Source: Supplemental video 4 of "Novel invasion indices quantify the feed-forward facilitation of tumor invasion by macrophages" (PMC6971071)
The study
The authors grow tumor cells as 3D spheroids, embed them in Matrigel (a laminin-rich gel), and develop a bright-field image analysis to measure invasion into the gel. They apply it to ask whether medium conditioned by macrophages affects the behavior of lung tumor cells.

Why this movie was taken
It is the control, a spheroid of LLC1 mouse Lewis lung carcinoma cells in complete culture medium, without macrophage-conditioned medium; a companion movie shows LLC1 in medium conditioned by Raw264.7 mouse macrophages. Imaging is transmitted light with no fluorescent marker: the spheroid appears dark and the surrounding gel bright. Single panel; only part of the spheroid is in view, at upper right. The printed clock runs from 2 h to 98 h over 49 frames, about 2 h apart (the methods state 30 min intervals for 72 h, which does not match). No scale bar is shown and the scale is not stated.

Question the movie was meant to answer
How do the spheroid and the cells at its edge behave over time in Matrigel in ordinary medium, and do cells move into the gel?

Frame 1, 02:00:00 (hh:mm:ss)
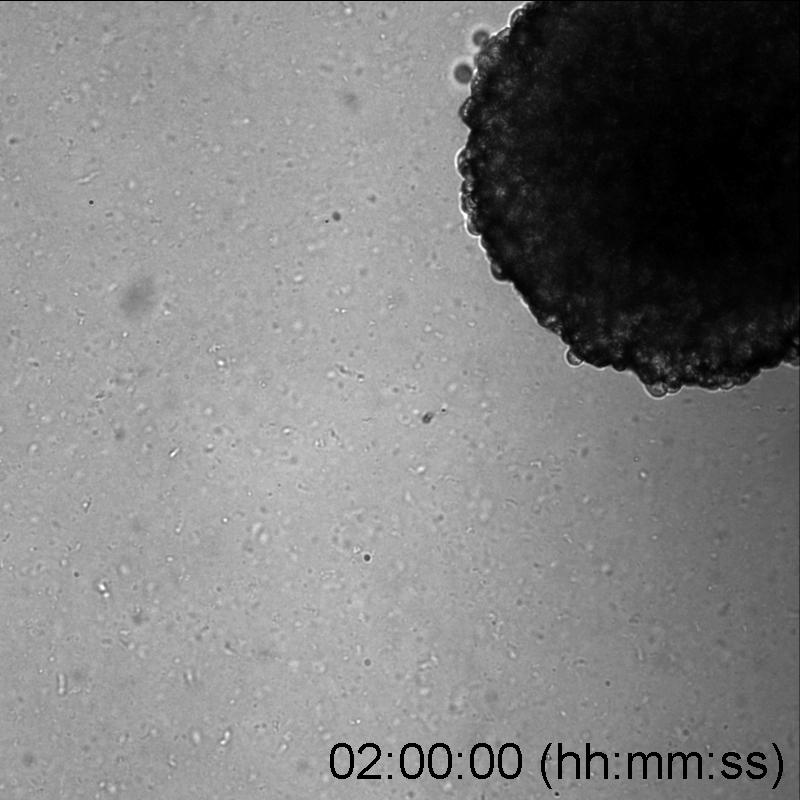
The LLC1 carcinoma cells are still held together as one compact spheroid, and none has visibly entered the Matrigel two hours into the record. Hundreds or thousands of cells are probably stacked here, so the mass blocks almost all transmitted light, and only the thinner rim lets individual cells show. Those rim cells are rounded and bulge outward like cobbles, with no protrusions reaching into the gel. A couple of round bodies beside the upper flank are probably loosely attached or shed cells, out of focus, rather than invaders.

Cell–cell adhesion and cortical tension normally keep such an aggregate compact. Matrigel supplies laminin, collagen IV and bound growth factors that rim cells can grip through integrins. To leave, a cell must weaken its contacts with neighbours, extend actin-driven protrusions, and pull or digest its way through the matrix. In other spheroids, proliferation concentrates in the well-fed outer layers while the core runs short of oxygen and nutrients; this unlabelled view cannot show that.

The experiment asks what these cells do without macrophage-derived signals. Expansion by a smooth, coherent margin would point to growth, whereas strands or separated cells in the gel would indicate invasion. The surrounding specks look like gel texture and debris.

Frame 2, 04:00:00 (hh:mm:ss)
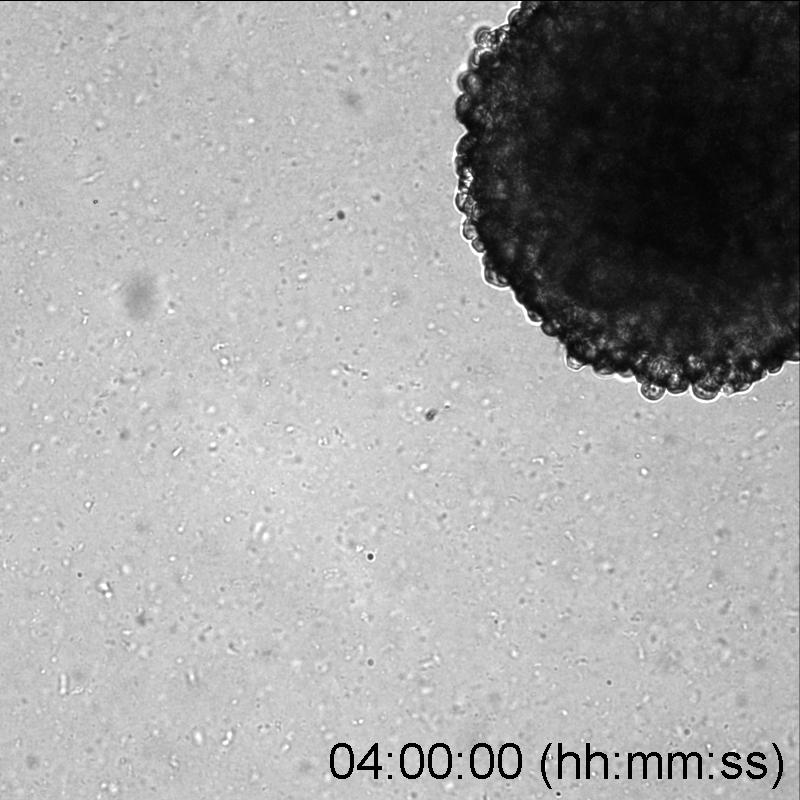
The rim cells are loosening into a more beaded surface layer, but the spheroid remains one mass and no cell has entered the Matrigel. Along the lower edge, several cells now bulge as distinct spheres where the margin was flatter at 2 h, while the overall outline has barely advanced. Brighter illumination and a possible focus change exaggerate this, although the new bumps in the outline suggest real rearrangement.

Surface cells probably round up as cortical actomyosin tension outweighs adhesion to their neighbours; some may be rounding for mitosis, but no division is resolved. The gel is already shifting slightly toward the spheroid: specks beside the flank move sideways toward it and those below move up, by roughly a tenth to a fifth of a cell width. Because the direction depends on place, a simple shift of the field cannot explain all of it. The rim cells may be starting to pull, but their smooth fronts show no protrusions, and freshly set gel could still be settling.

The two bodies beside the upper flank now look continuous with the rim, so they were more likely loosely attached surface cells than shed ones.

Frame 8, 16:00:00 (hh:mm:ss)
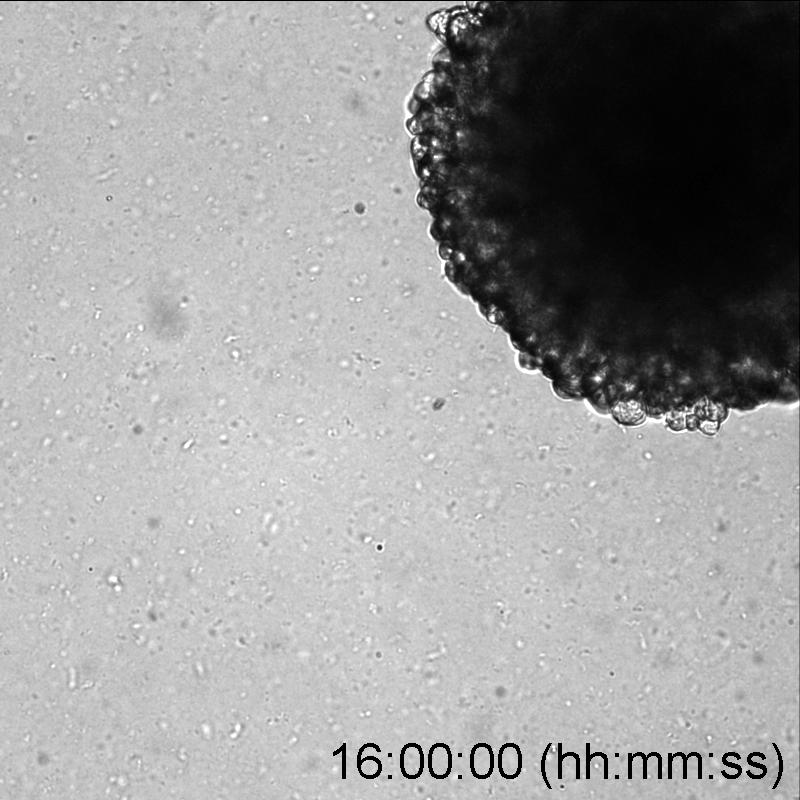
The spheroid is expanding as one cohesive mass, with its margin advancing one to two cell widths along both the flank and the lower edge, and no cell has separated into the Matrigel. The gel moves the opposite way, converging on the spheroid: specks beside the flank shift sideways toward it and those below shift upward, by about half a cell width. Field drift cannot converge, so rim cells may already be pulling through integrins and actomyosin. Distant specks move almost as far as nearer ones, however, so shrinkage of the gel as a whole could contribute. Fibrosarcoma spheroids in collagen draw nearby matrix inward within hours of embedding (PMC4791242).

Proliferation near the surface probably drives much of the expansion, with looser packing adding to it. The translucent rim has thickened, and rounded cells form grape-like clusters on the upper flank and lower edge. These clusters change shape and membership every couple of hours, so rim cells are mobile or blebbing while still attached; divisions cannot be resolved. A small pointed process appears on the lower flank around 12 h and is gone by 14 h, perhaps a brief probe of the matrix. So far this resembles growth with surface remodelling more than invasion.

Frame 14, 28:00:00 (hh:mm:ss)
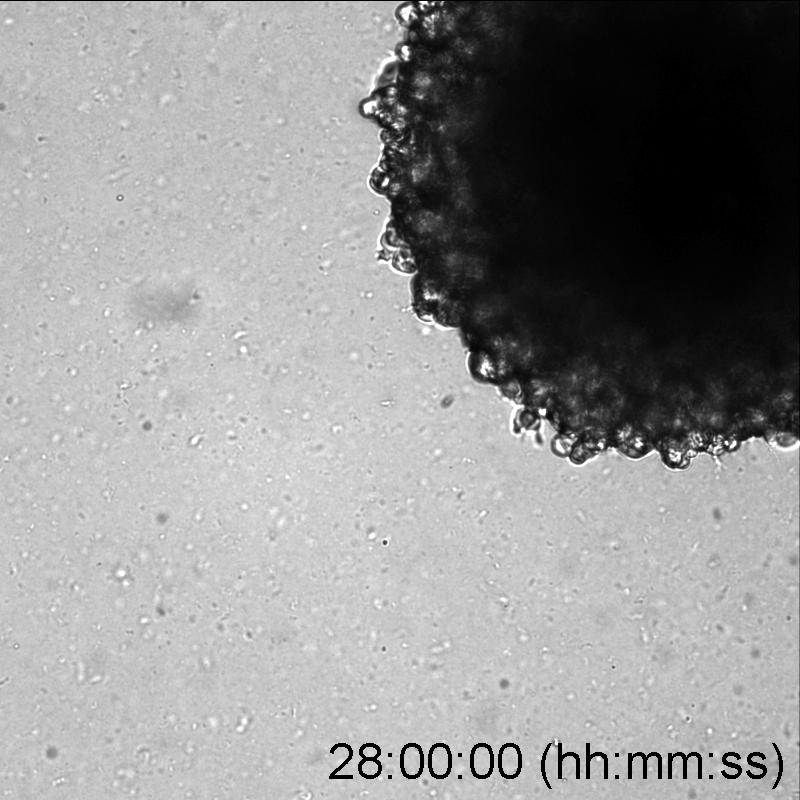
The rim cells have begun probing the Matrigel repeatedly, while the LLC1 spheroid keeps expanding as one connected mass and draws the nearby gel inward. Its margin advances by roughly one to two cell widths on both the flank and the lower edge. A gel speck that had lain clear of the flank moves more than a cell width toward the rim between 16 and 24 h, so rim and speck meet from both sides. Distant specks move several times less over those hours, which points to pulling by the rim as well as growth. Steady, broad advance still fits surface proliferation plus looser packing, though divisions cannot be resolved.

The margin is becoming lobed as small groups of rounded cells bulge out separately, probably because growth and cell–cell adhesion vary locally. Fine, sometimes forked processes appear on the lower flank at 18 h and on another rim cell at 20 h. A branched cell reaches farther by 26 h; at 28 h that site holds a rounder cell with shorter projections, and hair-like processes extend from the lower edge. These are probably actin-based protrusions testing for integrin grip.

The brief process at 12 h now looks like an early example. No cell has clearly detached, so this is probing rather than established invasion.

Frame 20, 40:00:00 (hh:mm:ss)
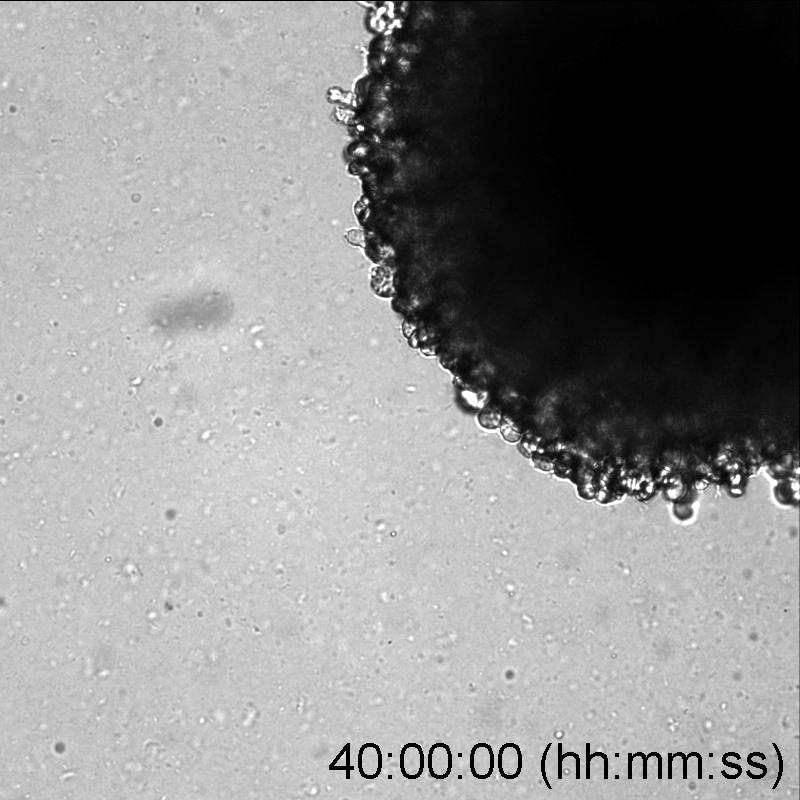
The LLC1 spheroid keeps growing as one coherent mass while pulling on the Matrigel more clearly. The margin advances about one to two cell widths, while gel specks shift inward from both flank and lower side, nearer ones about twice as far as distant ones. Rim cells are probably gripping matrix through integrins and contracting it with actomyosin, since a fall-off with distance fits pulling at the rim better than shrinkage of the whole gel.

Protrusion remains transient. Fine processes appear near the lower flank around 30–32 h and again at 38 h, and a large rounded bulge at 32 h broadens into the rim by about 38 h. On the flank, a small round cell bulges out at 34–36 h and stands clear of the rim at 38 h; by 40 h only an attached round cell is seen there. This could be a brief, perhaps tethered, excursion or a shed fragment. At 40 h, a cell group reaches out from the upper flank and a round cell hangs below on a narrow neck.

A blurred body far out in the gel keeps changing shape, separating into two at 36 h and looking joined at 40 h. It is probably two stray living cells out of focus, not seen leaving the spheroid.

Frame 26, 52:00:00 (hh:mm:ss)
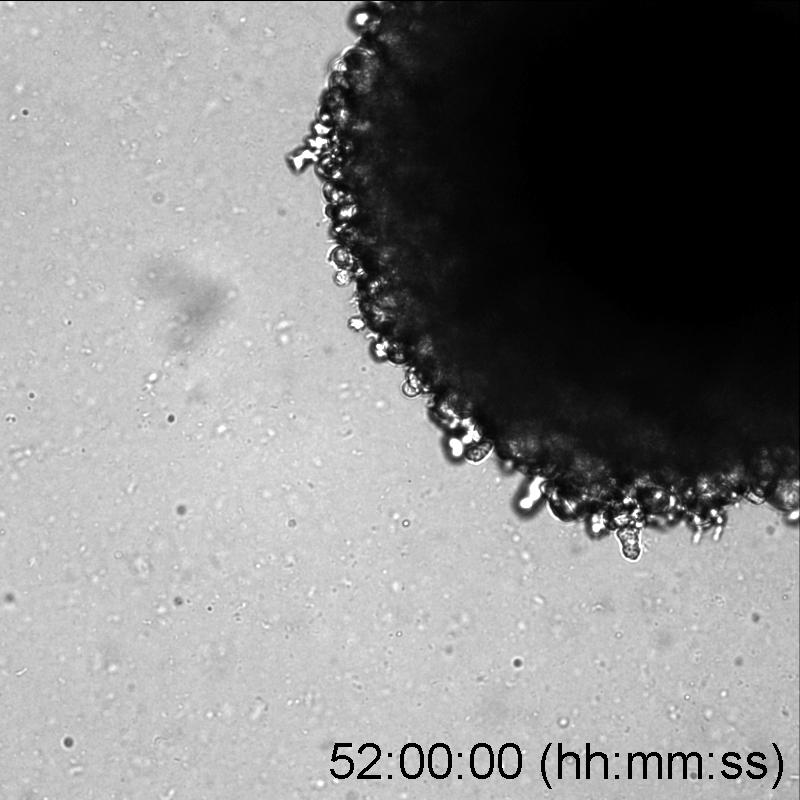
The LLC1 rim cells are moving from brief probing toward larger, longer-lasting outgrowths, but all still appear attached to the spheroid. On the lower flank, fine processes appear at 44 h and splay into the gel at 46–48 h, then give way to rounded bodies by 50 h, so these still look like retracted probes. By contrast, a group on the upper flank reaches out by 50 h and remains at 52 h, as does an elongated body near the lower edge. A blunt finger there also lengthens, probably one or two cells pushing in while still gripping their neighbours.

The whole margin advances about another cell width. Gel specks keep shifting inward, rightward beside the flank and more upward below the spheroid, with larger shifts near the flank. This strengthens the case for traction: growth alone should push matrix outward, so rim cells are probably pulling it through integrins and actomyosin.

The blurred distant body separates into two by 46–48 h and then looks joined again, supporting motile stray cells.

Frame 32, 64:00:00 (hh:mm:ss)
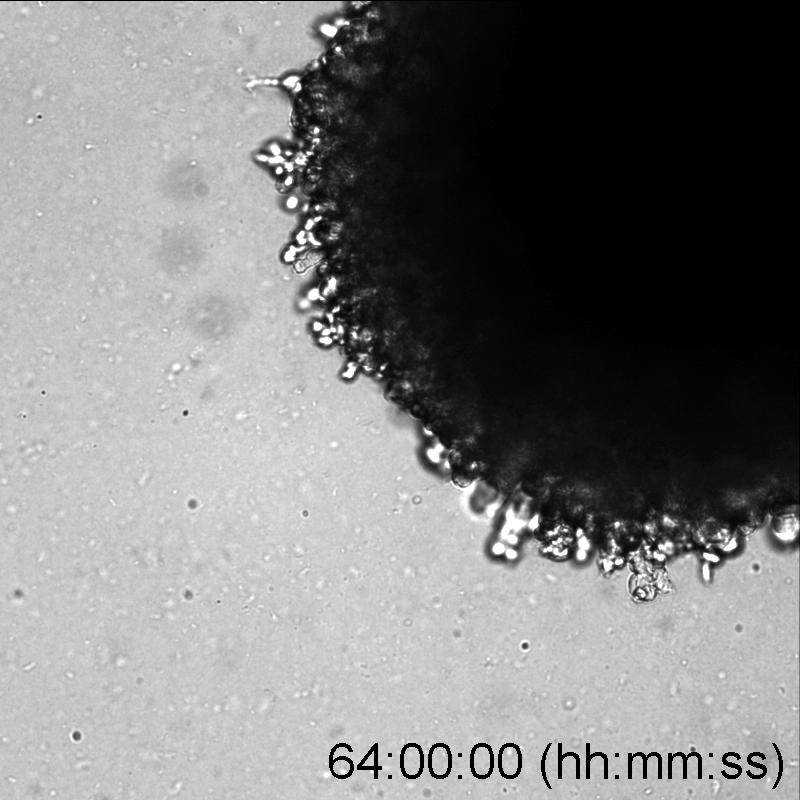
The LLC1 rim cells now enter the Matrigel as short multicellular strands, so this control spheroid has gone beyond brief probing, although the strands are unstable. On the lower flank, a beaded chain of rounded cells appears by 56 h, is still extended at 62 h, then shortens into a broader cluster by 64 h. The upper-flank group reaches out at 56–60 h and shortens sooner, and the finger below persists for the whole interval, ending as a clump of round cells.

One upper-flank cell makes the longest single-cell excursion yet: a round body, out of focus, stands clear of the rim at 58 h and several cell widths away at 60 h, when a thin process from the rim points toward it. By 62 h a round body, probably the same cell, is back beside the rim. Next to it a spindle-shaped cell sends out a long process, which still reaches outward at 64 h after the round body is lost from view. A tether or persistent cell–cell adhesion may be pulling such leaders back.

Gel specks move inward faster, especially just below the spheroid, strengthening the case for traction. The blurred distant bodies now number three, through separation or division.

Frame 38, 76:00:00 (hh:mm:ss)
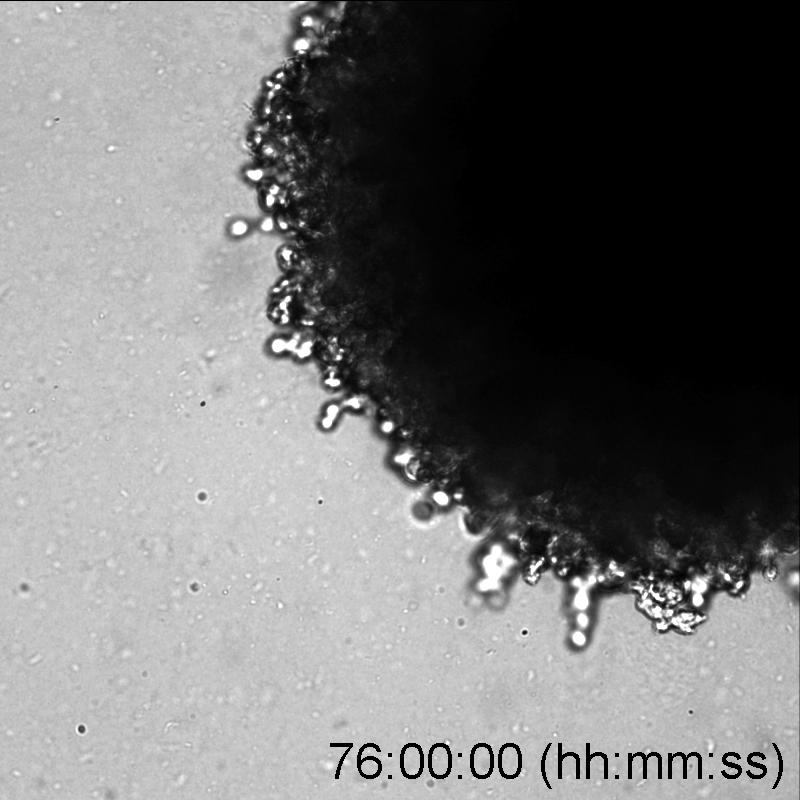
The LLC1 spheroid now invades mainly as cohesive strands, and some rim cells may be breaking away. Beneath the spheroid, a single-file chain of round cells appears by 68 h, lengthens by 72 h, shortens at 74 h and reaches out again by 76 h. The neighbouring finger grows into a thick multicellular column by 74 h, then collapses into a broad cluster. Followers probably stay coupled to leaders by cell–cell adhesion, so a strand recoils when its tip loses grip.

On the lower flank, a round body stands clear of the rim at 66 h and a second joins it by 70 h; by 76 h one remains, close to the rim. These are probably detached or thinly tethered cells, but being out of focus they could still connect above or below this plane.

The upper-flank process retracts as that region fills into a beaded layer, from which another round cell protrudes by 76 h. Growth carries the whole margin outward while nearby gel specks keep converging inward, consistent with continued traction.

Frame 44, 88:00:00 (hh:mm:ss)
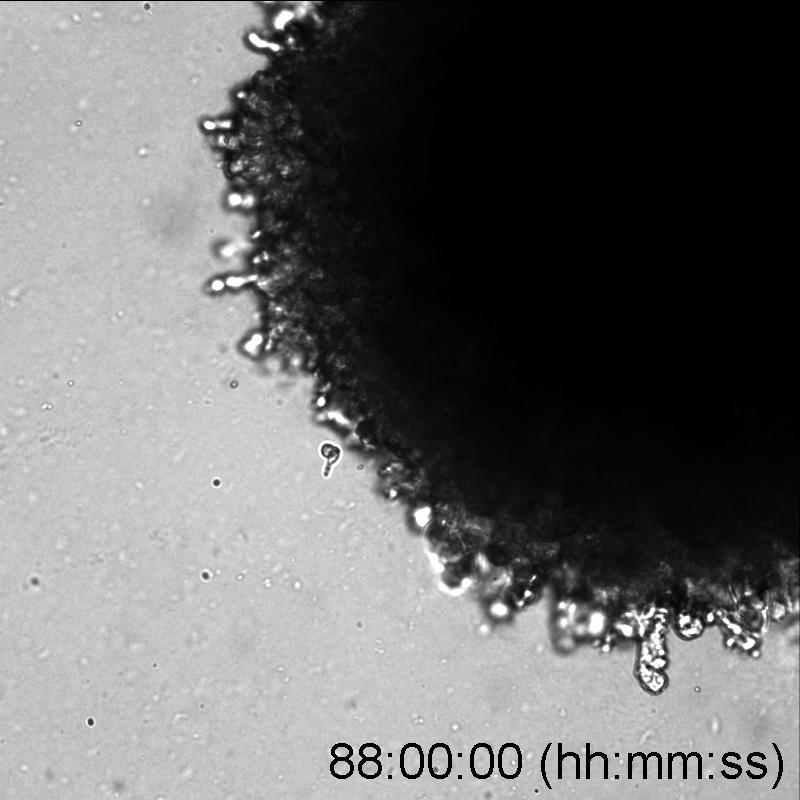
The LLC1 spheroid now releases what looks like a single cell into the Matrigel, while most invasion remains collective. On the lower flank, a spindle-shaped cell extends a long process away from the spheroid at 86 h; by 88 h it has rounded, keeping a short tail, with clear gel between it and the rim. A rounded cell in the same focus bulges from that stretch of rim at 84 h and is probably its source, making this the best candidate yet for detachment. The upper-flank round cell stands clear at 78 h, but a blurred round body, probably the same cell, is beside the rim at 80 h. Another round cell stands clear lower on the flank at 80 h and is lost by 84 h, so these separations are brief or pass out of focus.

Below the spheroid, the single-file chain forks, clusters, re-extends at 84 h and clusters again. Its neighbouring clump instead splits into short fingers, one becoming a thick multicellular column by 88 h. Several two- or three-cell strands also project from the upper flank, so invasion sites are multiplying.

The margin still advances, while nearby gel specks move inward several times farther than distant ones, strong support for traction, probably through integrins and actomyosin.

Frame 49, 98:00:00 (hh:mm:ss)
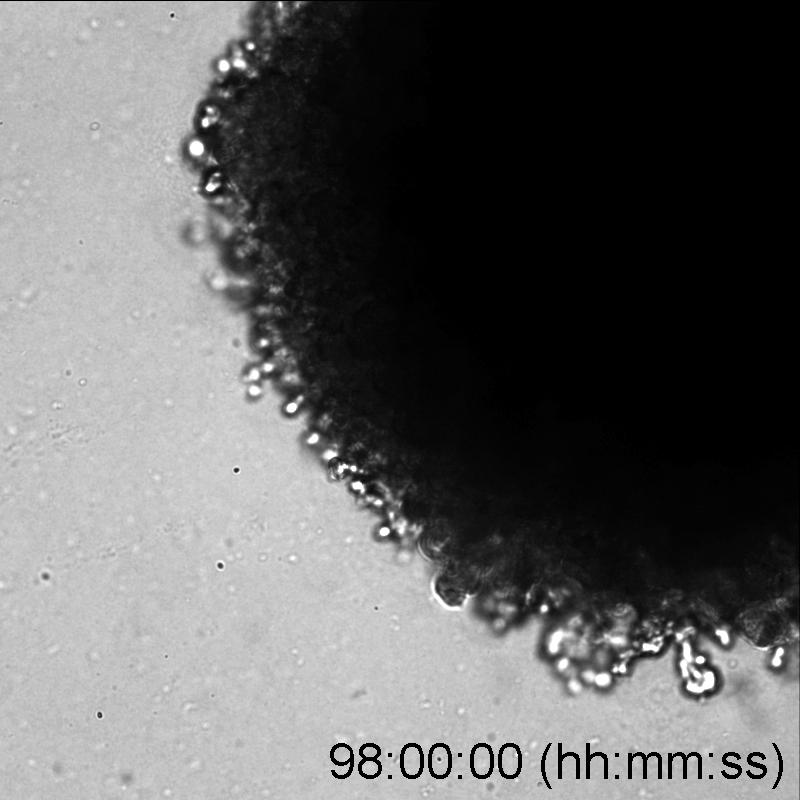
The LLC1 spheroid reclaims its best candidate for an escaped cell, so that release was temporary at most. The cell rounded at 88 h becomes two similar spindle-shaped bodies joined by a thin bridge at 90 h, and by 94 h two separately outlined cells lie side by side. Rounding followed by two lasting, similar cells makes division in the gel the likelier reading, although no nucleus or spindle is seen. The pair touches the rim at 92 h and still projects at 94 h; one round cell remains visible at 96 h, flush with the rim by 98 h. The margin advances about a cell width here while the pair moves little overall up to 94 h, so the growing rim overtakes it, probably helped by cell–cell adhesion and inward-moving gel.

Collective invasion stays unstable too. The upper-flank strands shorten into a beaded layer by 94 h, and the thick column below thins, bends, then ends as a round cluster on a narrow stalk, while its neighbour swells into a broad lobe. Gel specks still converge, nearer ones farther, consistent with traction.

Without macrophage-conditioned medium, these cells do enter Matrigel, but mainly as short, reversible strands on a growing, cohesive mass.

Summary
The LLC1 spheroid grows as a cohesive mass while its rim cells grip, pull and intermittently enter the Matrigel. At 2 h it is compact, with rounded, cobbled rim cells. By 16 h its margin has advanced and the rim has thickened into grape-like clusters, probably through surface proliferation and looser packing. Gel specks converge on the spheroid from the first hours. By 16–24 h one beside the flank moves more than a cell width inward, several times farther than distant ones, as expected if rim cells contract the matrix with actomyosin. Fine, short-lived processes appear from about 12 h and become frequent from 18 h, probably actin-based probes seeking integrin grip.

Outgrowths last longer from about 50 h and become multicellular strands by 56–64 h. At 76 h a single-file chain extends below the spheroid. Strands repeatedly extend, shorten and collapse into clusters, probably because followers stay adherent to leaders. A seemingly separate cell at 88 h, probably dividing by 90 h, is back in the rim by 98 h. By then the margin has advanced roughly ten cell widths, with short outgrowths remaining.

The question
In ordinary medium the spheroid expands steadily, its edge cells become increasingly protrusive, and cells do move into the gel, mainly as short, attached, reversible strands. The movie answers this clearly for edge behaviour: compare the compact rim at 2 h, clusters at 16 h, the finger at 52 h, the chain at 76 h and the stalked cluster at 98 h. It answers only partly whether single cells escape. Candidates at 38, 58–60, 66–76, 78–80 and 86–90 h may be tethered out of plane, and the last is reabsorbed. In the companion movie, a spheroid in macrophage-conditioned medium already bristles with protrusions by 10 h and later carries long strands and separate cells far into the gel. That suggests the conditioned medium makes invasion earlier and more persistent, but one partial, unscaled spheroid per condition gives no invasion rate and needs replicates.

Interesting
1. Gel specks move inward while the margin moves outward, nearer ones farther, and this begins before protrusions are seen. Fibrosarcoma spheroids likewise pull collagen before invading (PMC4791242). Specks also converge early in the companion movie, so pulling alone probably does not decide whether strands last. I am confident of the convergence and less sure of its mechanism, especially early, when the whole gel may settle. Traction microscopy with embedded beads, plus blebbistatin or integrin-β1 blockade, would test it; gel settling needs a cell-free control.

2. Strands recoil instead of progressing, notably at 64, 74 and 92–98 h. Adhesion to followers, or failed grip at the tip, could limit escape. I am confident of the shortening, but the cause is a guess. Labelled cadherins and actin, laser cutting of strands, and adhesion knockdown would separate these ideas.

3. The lone cell rounds at 88 h, becomes two bridged bodies at 90 h and two distinct cells by 94 h. Division in the gel is the likelier reading; one cell squeezing through a narrow gap would not explain two lasting cells. An H2B nuclear reporter, imaged in 3D every few minutes, would confirm it and show whether the cell was ever truly detached.

